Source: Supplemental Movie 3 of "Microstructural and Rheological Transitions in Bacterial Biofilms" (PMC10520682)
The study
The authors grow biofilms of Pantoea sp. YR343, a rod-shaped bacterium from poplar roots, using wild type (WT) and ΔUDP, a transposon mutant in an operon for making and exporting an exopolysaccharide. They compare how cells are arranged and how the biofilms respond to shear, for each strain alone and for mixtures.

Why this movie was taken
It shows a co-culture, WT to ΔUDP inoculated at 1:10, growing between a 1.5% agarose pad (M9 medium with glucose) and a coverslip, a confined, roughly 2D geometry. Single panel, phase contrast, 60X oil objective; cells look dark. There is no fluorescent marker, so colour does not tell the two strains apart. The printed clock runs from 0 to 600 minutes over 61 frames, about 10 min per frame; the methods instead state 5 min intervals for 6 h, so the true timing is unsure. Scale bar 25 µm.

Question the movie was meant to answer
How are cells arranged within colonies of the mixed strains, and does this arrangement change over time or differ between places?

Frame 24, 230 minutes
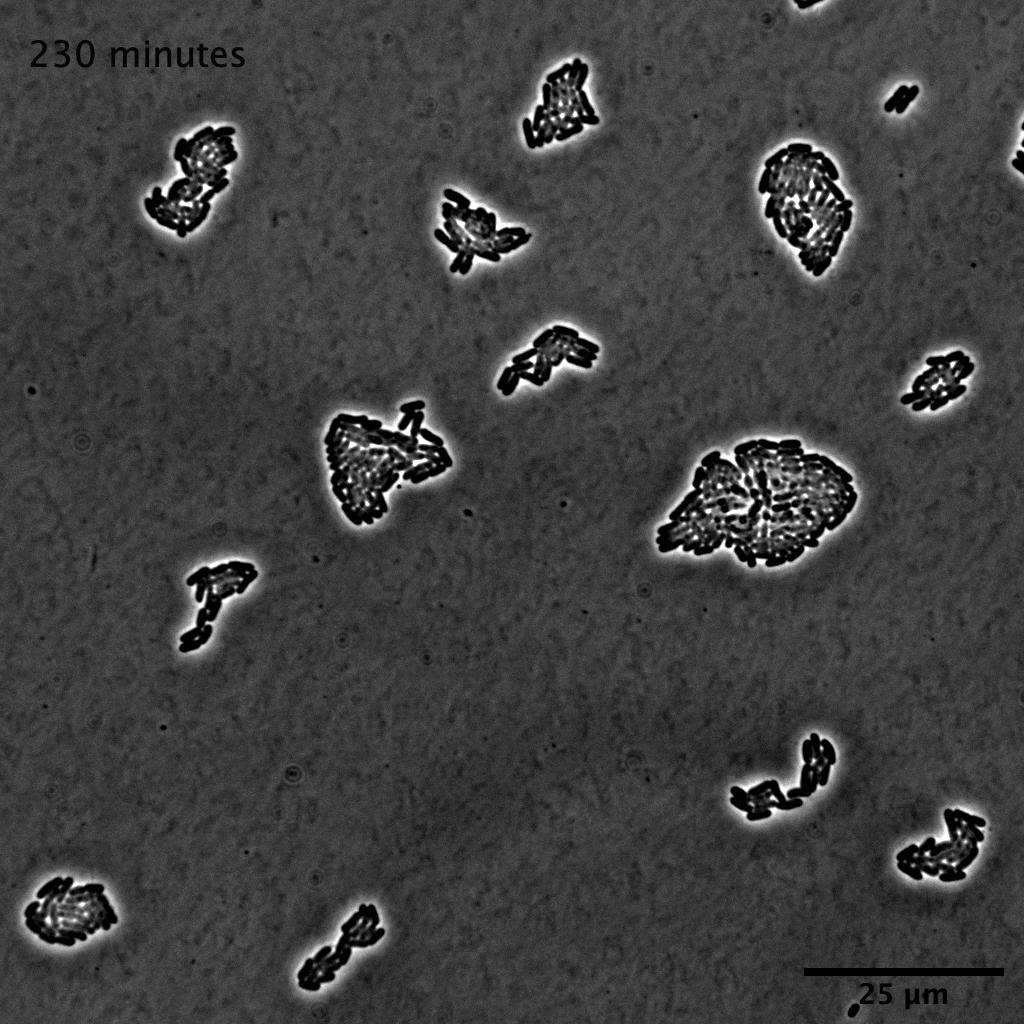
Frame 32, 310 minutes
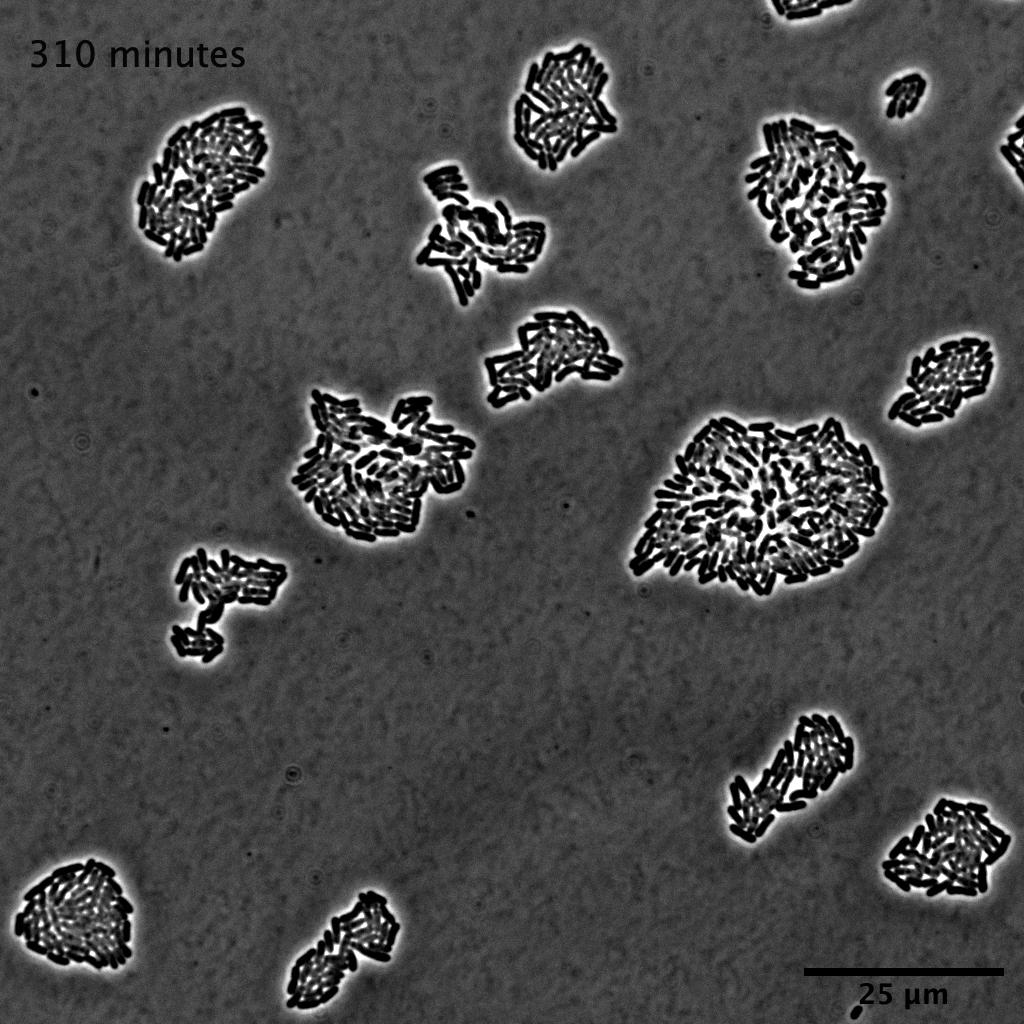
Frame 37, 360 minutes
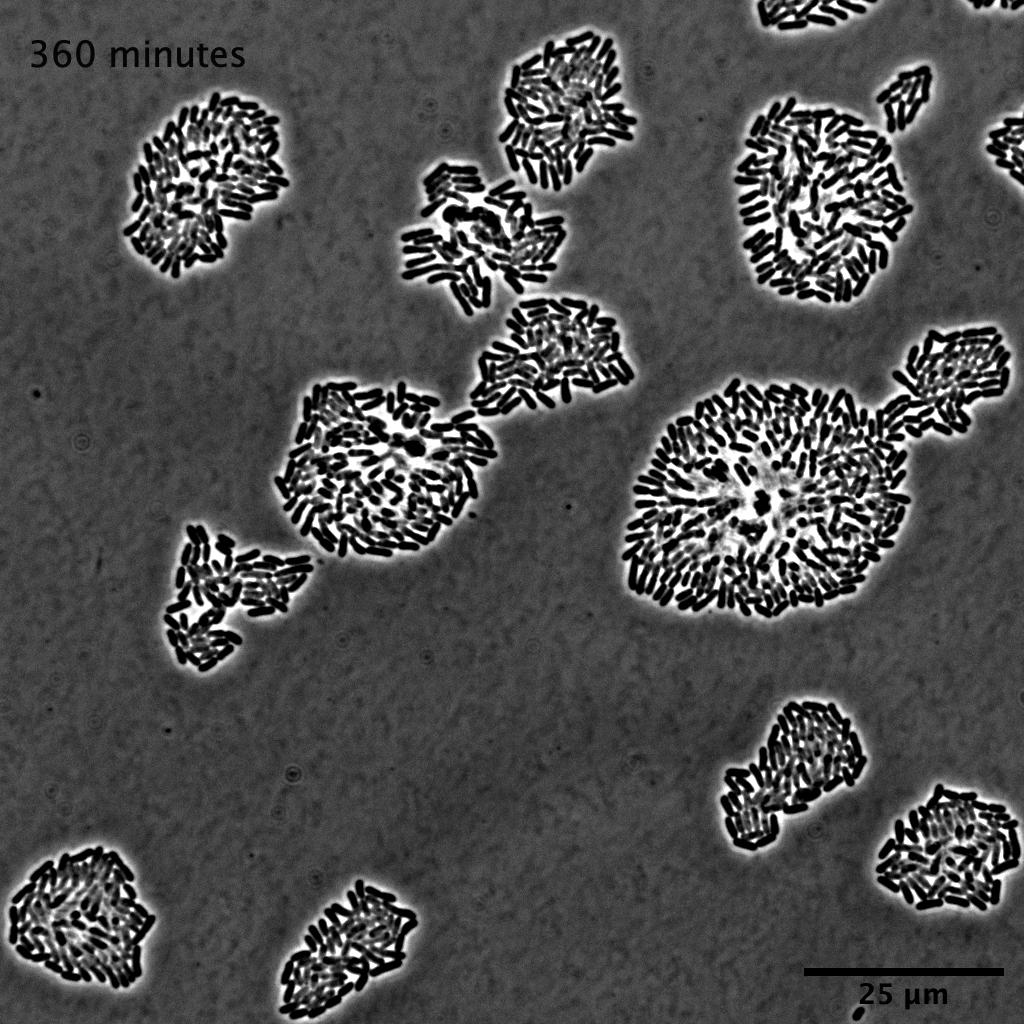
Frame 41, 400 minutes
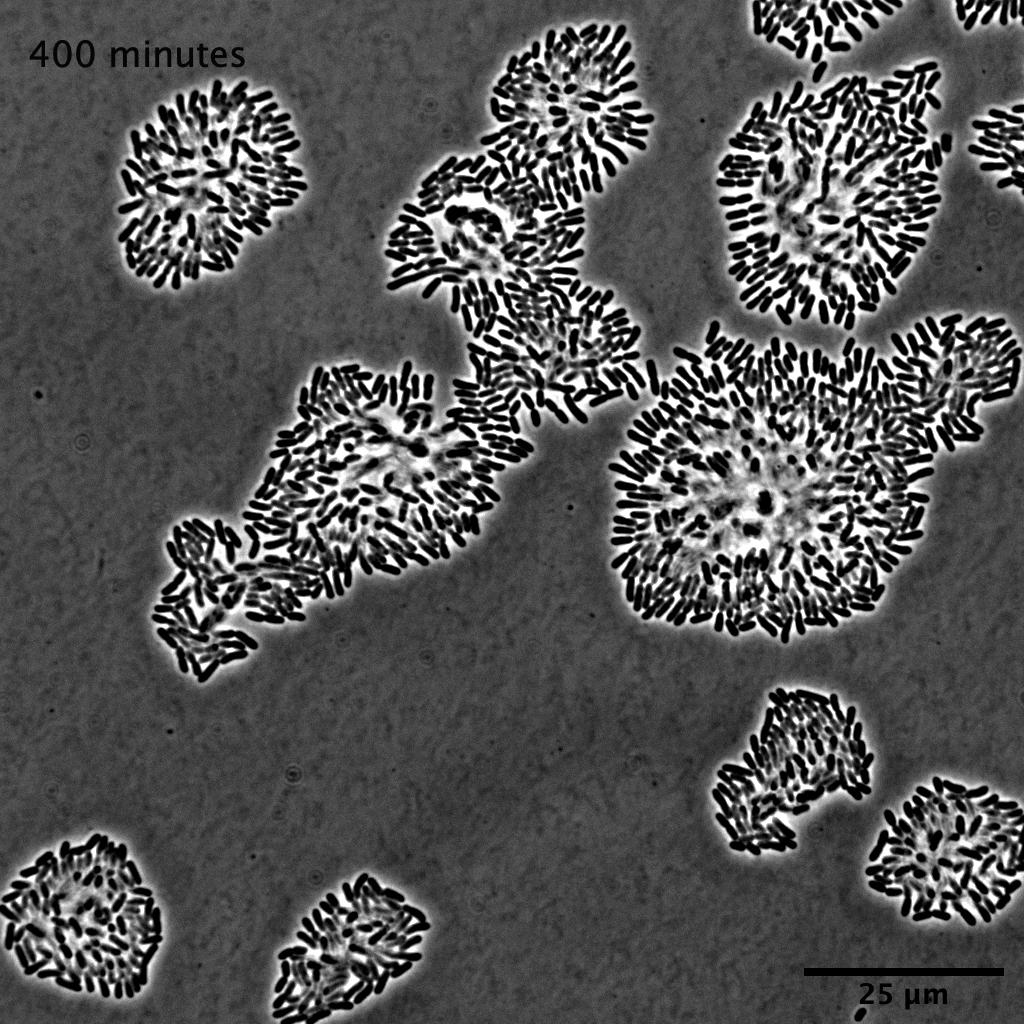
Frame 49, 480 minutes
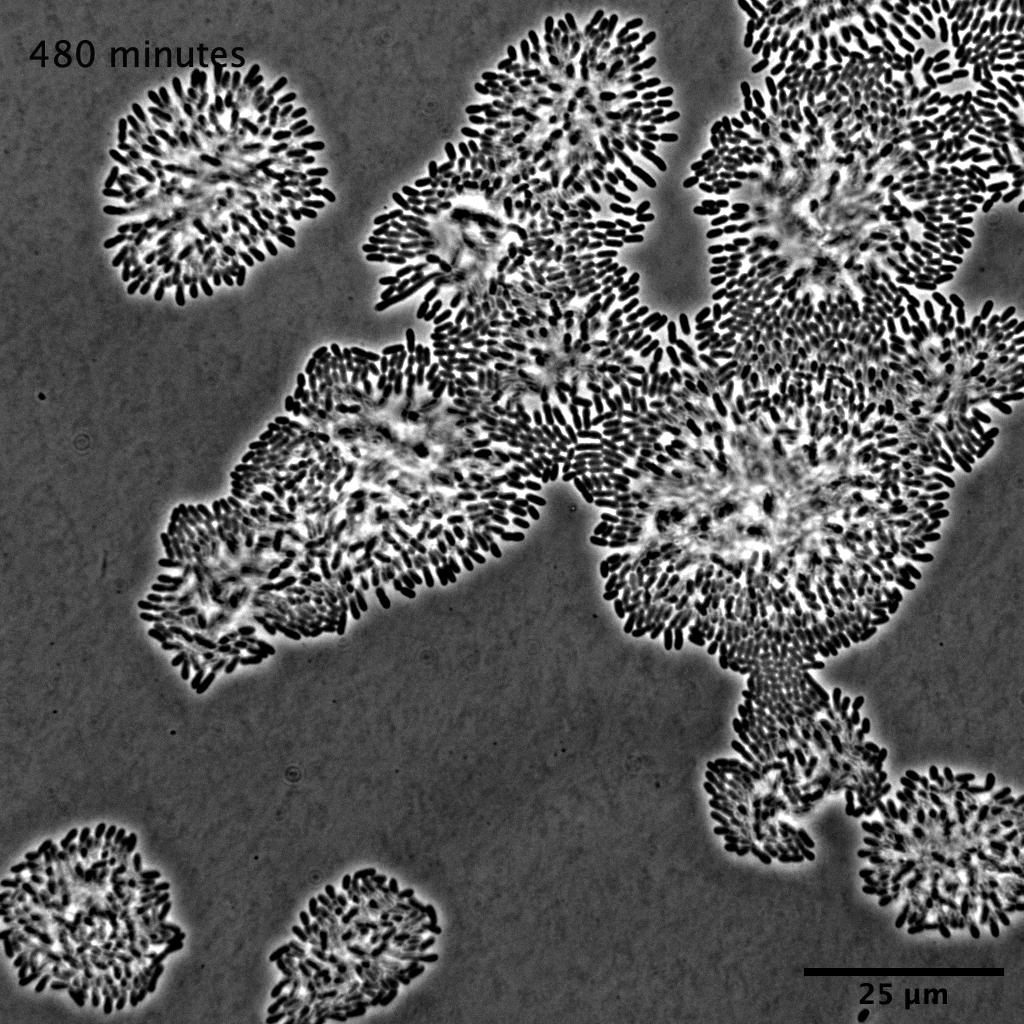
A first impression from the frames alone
Rims turn outward almost together in colonies of very different size. Seen: the large cluster begins turning its rim rods outward around 310 min. Most other colonies, though several times smaller and of different shape and founding history, follow within a short window of about 360-420 min on the printed clock. Inference: a pure size or pressure threshold predicts switching at similar size and so at widely spread times. The clustering in time suggests a shared cue added to the size effect, such as oxygen or glucose falling under the coverslip, a secreted signal, matrix production switching on, or a change in pad wetness. The earlier notes treat the switch colony by colony. A focus change near 370-390 min could exaggerate the gaps but cannot by itself rotate rods.

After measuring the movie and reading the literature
Colony rims turn outward within overlapping times
In one film of mixed bacterial colonies, edge cells stop lying along the rim in all 13 colonies and point outward in about 9, with larger colonies tending to go first but the times spread over less than a simple size trigger predicts; the cause is untested.

The decisive tests, strain labels, matrix imaging, replicate fields and a delayed second inoculum, cannot be run on these movies, so cause stays open. What can be tested is whether rim rods turn outward nearly together in colonies of very different size.

The turning is real but uneven. All 13 tracked colonies lose their edge alignment, and about 9 of 13 become radial-leaning; four, at left, lower left, bottom and lower right, never do. Turned rods are plain by eye in the upper-left colony, and background sharpness shows no step when turning is fastest. Only 8 of 13 cross the chosen score inside the reported 360-420 minutes; the full range is about 320-455. 'Almost together' and 'all' are too strong.

The quantitative point partly holds. Areas differed sixfold and doubled about every 7 frames, so a pure size threshold predicts 7 frames' delay per halving. The measured delay is about 3, and five of six score choices exclude each extreme, pure size and pure clock. Size and time together predict left-out colonies best. Against this, switching areas are less scattered than areas at a fixed time, and without the largest cluster the size trend is no longer significant (p 0.12).

In the WT movie 12 of 12 colonies lose edge alignment and 11 of 12 reach neutral. There a pure size threshold is excluded in six of six choices, but a pure clock in only two of six, with poorer outlines. In the ΔUDP movie 0 of 54 colony-frames reaches neutral, even at large area, though that film ends at 170 minutes by its clock.

My best reading is that exopolysaccharide made in the colonies draws water, spreads the cells and frees rim rods to turn. This fits the strains' difference but was not tested. A shared cue such as falling oxygen is possible and not shown; matrix building up with cell age would also narrow the timing. Founder composition could explain the weak colonies. Sharing of exopolysaccharide from the big cluster gains no support from distance.

The nearest paper is the source, which reports loosening and its exopolysaccharide dependence but, in what I read, no rod orientation or timing by colony. Published confined E. coli monolayers stay edge-aligned; radial order is described for inward growth, not isolated outward colonies; matrix swelling is known from V. cholerae. What is left as new is the rim turning and its timing, in one co-culture field and one WT field.

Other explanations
1. Pure size or pressure threshold (about 12%). For: switching area is less scattered (SD 0.44 doublings) than area at a fixed time (0.75); S = 0 CI touches the prediction. Against: other slopes are about half of prediction or less, spread too narrow in simulation, large ΔUDP colonies do not switch.
2. Pure field-wide cue (about 10%). For: most colonies rise in the same frames; four of six WT slope CIs include 0; without the largest cluster the co-culture slope does not exclude 0. Against: five of six co-culture CIs exclude 0, 135 min spread, four colonies never become radial.
3. EPS shared from WT to mutant colonies (about 10%). For: 13 of 13 change despite the nominal 1:10 ratio. Against: no relation to distance from the big cluster (rho 0.26, p 0.39; residual rho 0.15), a weak test with 13 colonies.
4. Founder composition sets onset and plateau (about 10%). It fits the scatter and the four weak colonies; untestable without markers.
5. Focus, display or segmentation artefact (about 3%). Against: turned rods visible by eye, no sharpness step, ΔUDP negative through the same pipeline.

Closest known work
Nearest: PMC10520682 (source; opened): EPS-dependent loosening with time; new here is only the rim orientation and its timing per colony.
PMC6180060 (opened, passages): confined E. coli monolayers align along the edge; same as our early state, no switch to radial.
PMC8963879 (opened, passages): radial order in inward growth; same order parameter; no radial alignment seen in regular isolated monolayers, whereas our colonies grow outward.
PMC4208374 (opened, passages): colony size at the 2D-to-3D transition under agarose, explained by mechanics; no EPS or rim turning.
PMC5569112 (opened, passages): matrix osmotic swelling in V. cholerae pushes out non-producers; supports swelling, argues against free sharing; no rim timing.
PMC8599862 (abstract in search only): reorientation cascade in V. cholerae biofilms; growth and cell-surface interaction.

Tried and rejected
A rod filter on whole dark areas and whole-object segmentation were dropped for edge bias and merged rods. A texture-based mask caught the halo in the main movie, replaced in a check. Packing from a fixed grey level falls in nearly all colonies from about frame 20 and depends on halo and size, so it was not used for timing. Distance to the large cluster, solidity, aspect ratio and position did not explain timing (all p > 0.1). Dropping frame-edge colonies changed little. Cell counts were not reliable enough to replace area.

